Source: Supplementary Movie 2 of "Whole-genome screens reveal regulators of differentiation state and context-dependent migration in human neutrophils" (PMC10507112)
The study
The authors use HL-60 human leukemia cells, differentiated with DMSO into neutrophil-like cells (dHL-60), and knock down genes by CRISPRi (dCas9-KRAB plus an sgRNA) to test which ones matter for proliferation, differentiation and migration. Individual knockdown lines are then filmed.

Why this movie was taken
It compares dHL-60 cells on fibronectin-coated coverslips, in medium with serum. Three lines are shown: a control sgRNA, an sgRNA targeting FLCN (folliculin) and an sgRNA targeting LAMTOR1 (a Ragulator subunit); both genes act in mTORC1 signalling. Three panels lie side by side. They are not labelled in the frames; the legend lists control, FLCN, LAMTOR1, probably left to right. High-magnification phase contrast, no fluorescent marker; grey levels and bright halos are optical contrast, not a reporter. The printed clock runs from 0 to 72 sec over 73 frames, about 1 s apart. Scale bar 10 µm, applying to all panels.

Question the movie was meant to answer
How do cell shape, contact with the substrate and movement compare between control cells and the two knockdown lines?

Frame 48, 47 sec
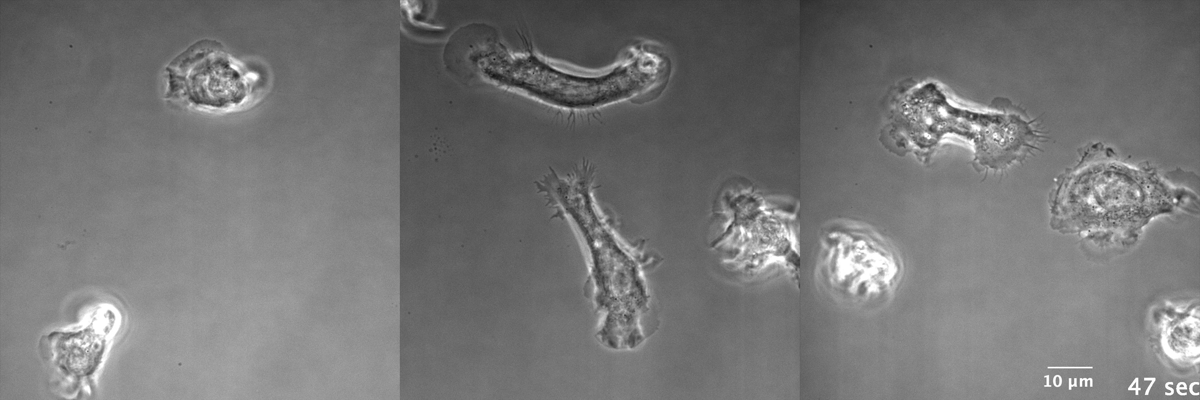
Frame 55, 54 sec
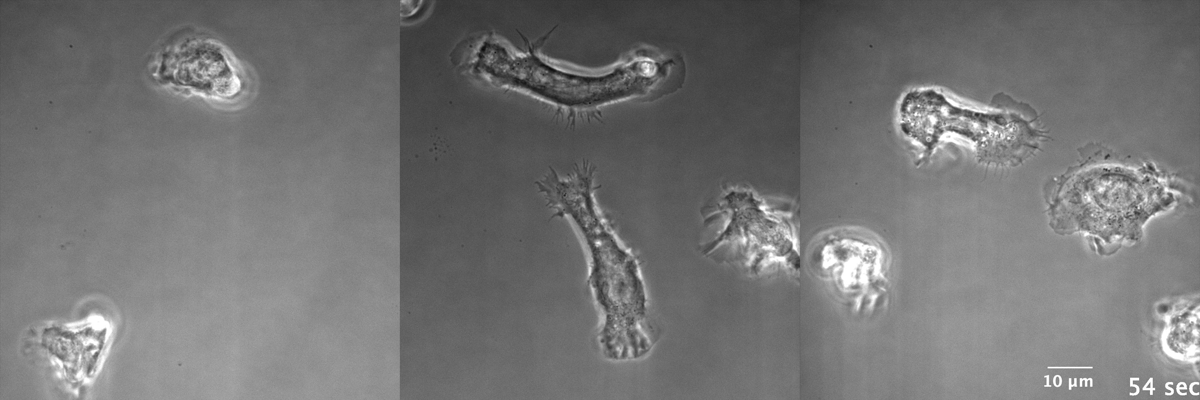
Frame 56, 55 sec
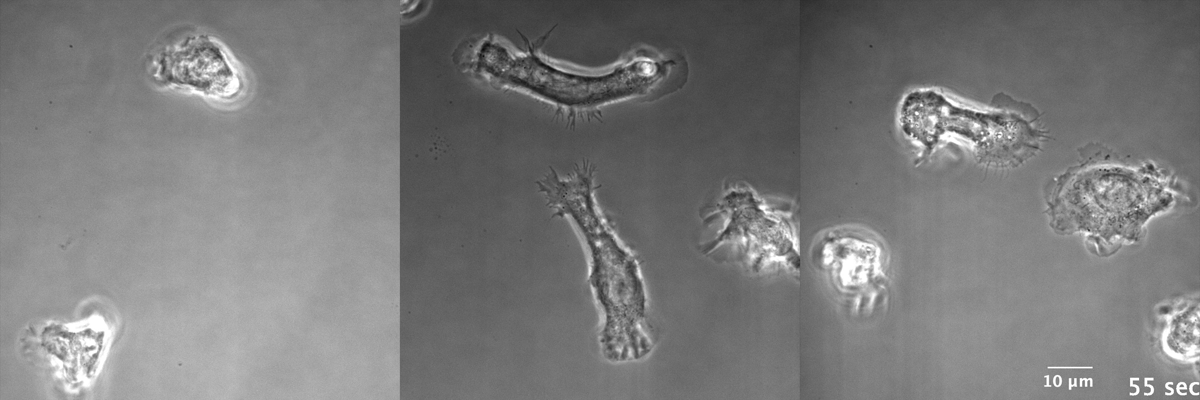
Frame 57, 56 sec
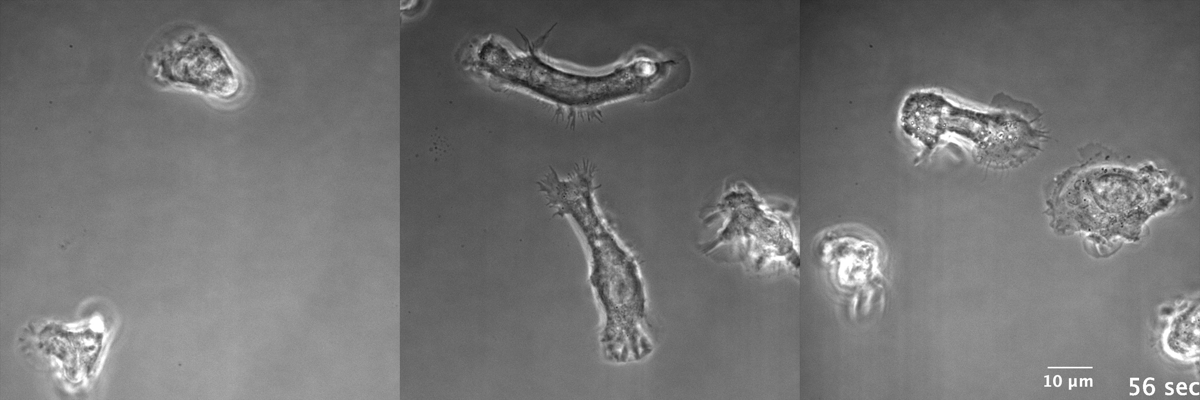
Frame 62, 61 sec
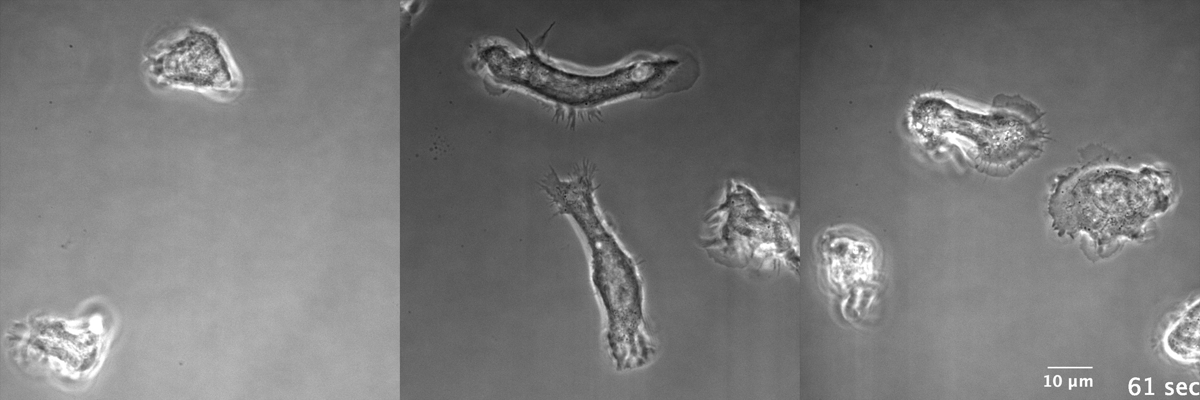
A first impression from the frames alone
A LAMTOR1-knockdown cell swaps front and rear end-for-end without a net run. Frames: until about 47 s the end nearest the broad cell is fringed with fine fibres and the opposite end carries lamellae. From about 51 s that opposite end retracts and thickens. By 63 s the formerly fibre-fringed end bears the broad lamella, and by 69 s fibres fan out around the other end. The waist stays narrow and the cell ends near where it started. Established: migrating neutrophils usually hold a stable uropod and turn by steering the front. Inference: the rear identity (myosin II/RhoA side) may be labile when adhesion prevents travel, or LAMTOR1 loss may itself destabilise polarity. The control cell that changed fronts did so through its flank and kept its tail knob, which is a different kind of turn.

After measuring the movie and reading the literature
Stuck knockdown cell swaps front and back twice
One of the two fully visible, flattened LAMTOR1-knockdown cells stayed in place while its leading edge passed from one end to the other and back again; similar shifts seen by eye in cells of two other knockdown lines suggest this is not special to LAMTOR1, but too few cells were filmed to compare rates.

First, what could not be shown. Whether end-for-end swapping is commoner after LAMTOR1 loss cannot be tested: there are two control cells, both smaller, no matched spreading and no myosin or Rac reporter. The one quantitative comparison I could run, a cell-centred outer-area index, did not separate knockdowns from controls; both controls changed sign, one FLCN cell never did and the broad LAMTOR1 cell had no qualifying swap.

What is seen is one clear event. A polarised neutrophil normally keeps one front and one rear. The dumbbell-shaped LAMTOR1 cell, 1 of 2 whole flat cells in its panel, starts with a broad right end and a small, spiky left end. The right lamella withdraws and leaves a fan of fibres while the left end spreads. From about frame 50 the left end collapses and rounds, broad lamellae fill out at the right, and by frame 69 fibres surround the left end. In laboratory coordinates the left end goes from 123 to 282 to 145 µm2 and the right from 267 to about 175 to 294 µm2, crossing at t=20 and t=56 at three thresholds, while the centroid returns to within 1 µm. The first reader therefore saw a real swap, but it is the return half of a there-and-back cycle, and the waist does not stay constantly narrow. New right-hand lamellae appear before the left front fails, which looks like competition between two fronts.

By eye, both whole FLCN cells shift their main lamella, one of them only once, and the loosely attached ITGB2 cell moves its ruffles from end to end. This counts against a cause particular to LAMTOR1 or to strong adhesion, though those are three cells and the area index does not confirm the FLCN ones. By eye, neither control exchanges lamella and fibres.

The paper already reports poor front-back polarity and lower persistence in both lines, without describing end-for-end exchange. Antiphase lamellipodia are known in melanoma cells, weakly polarised HL-60 cells reverse most readily, and Ragulator activates myosin II in leukocytes. What remains new is a single example, with its cause untested.

Two cautions. The shared control recording carries clocks of about 0.5 and 1 s per frame in the two movies. The stills in Supplementary Fig. 5b appear to run backwards relative to Movie 2 (by eye).

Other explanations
1. LAMTOR1 loss specifically weakens a myosin II rear through Ragulator-MPRIP. About 15%. For: Ragulator promotes myosin II contraction and Lamtor1 sits at the uropod in dendritic cells (PMC8184920); lower myosin light chain activity makes HL-60 rears easier to reverse (PMC8595366). Against: ITGB2 (1 cell) and FLCN (2 cells) look similar by eye; 1 of 2 LAMTOR1 cells shows no swap; random velocity on fibronectin and adhesion were normal in Lamtor1-null dendritic cells. Untested: myosin reporter.
2. Ordinary protrusion fluctuation that control cells also show. About 20%. For: outer-area asymmetry changes sign in both controls. Against: by eye neither control (0 of 2) exchanges lamella and retraction fibres end-for-end; they travel with one front.
3. Macrophage-like shift in both lines (Supplementary Table 1). Possible upstream contributor, about 30%; not exclusive of the best explanation and untested here.
4. Strong adhesion is required. Weakened by the loosely attached ITGB2 cell (1 of 1) and that line's lowest persistence (Fig. 5d).
5. Contact with the broad neighbour triggers right-end retraction. About 10%: close near frames 10-20, but the right end later regrows.
6. Focus, drift or splice artefact: under 3%. Reversed playback: under 5%, as control cells move lamella first; it would not remove the swap.

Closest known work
Nearest, opened: PMC5436877 (models data of Park et al. 2017, not opened). Melanoma cells on fibronectin-coated post arrays show two lamellipodia at opposite ends oscillating out of phase, at rates altered by fibronectin density. Same pattern; left as new: one neutrophil-like knockdown cell, flat substrate, one cycle.
Opened: PMC8595366. HL-60 cells in channels reverse under optogenetic stimulation, weakly polarised and slow cells most readily, myosin II limiting it. Same cell type; induced and confined there, unstimulated on open 2D here.
Opened: PMC8184920. Lamtor1/Ragulator activates myosin II through MPRIP in leukocytes. Same gene; passages read show no end swapping.
Opening only, not opened: PMC10150694 (HL-60 leading-edge competition); PMC7153896 (pole-to-pole reversals on microlanes); PMC4900667 (membrane tension limits secondary fronts).

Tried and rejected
Cell-centred end-area index on six cells as a test of specificity: it does not separate knockdowns from controls, so no rate difference is claimed. It was run after seeing the movie and its lower-control mask is disturbed by tail and focus. Earlier masks: a check lost the target to its neighbour; a check cropped the right end, so its LAMTOR1 numbers are not used. The thin lamella of the top FLCN cell is partly missed or jumps (up to 136 µm2 between frames), so that cell is read by eye. Movie 1's control was rejected as an independent control. A 'single reversal' was rejected because the ends exchange twice.

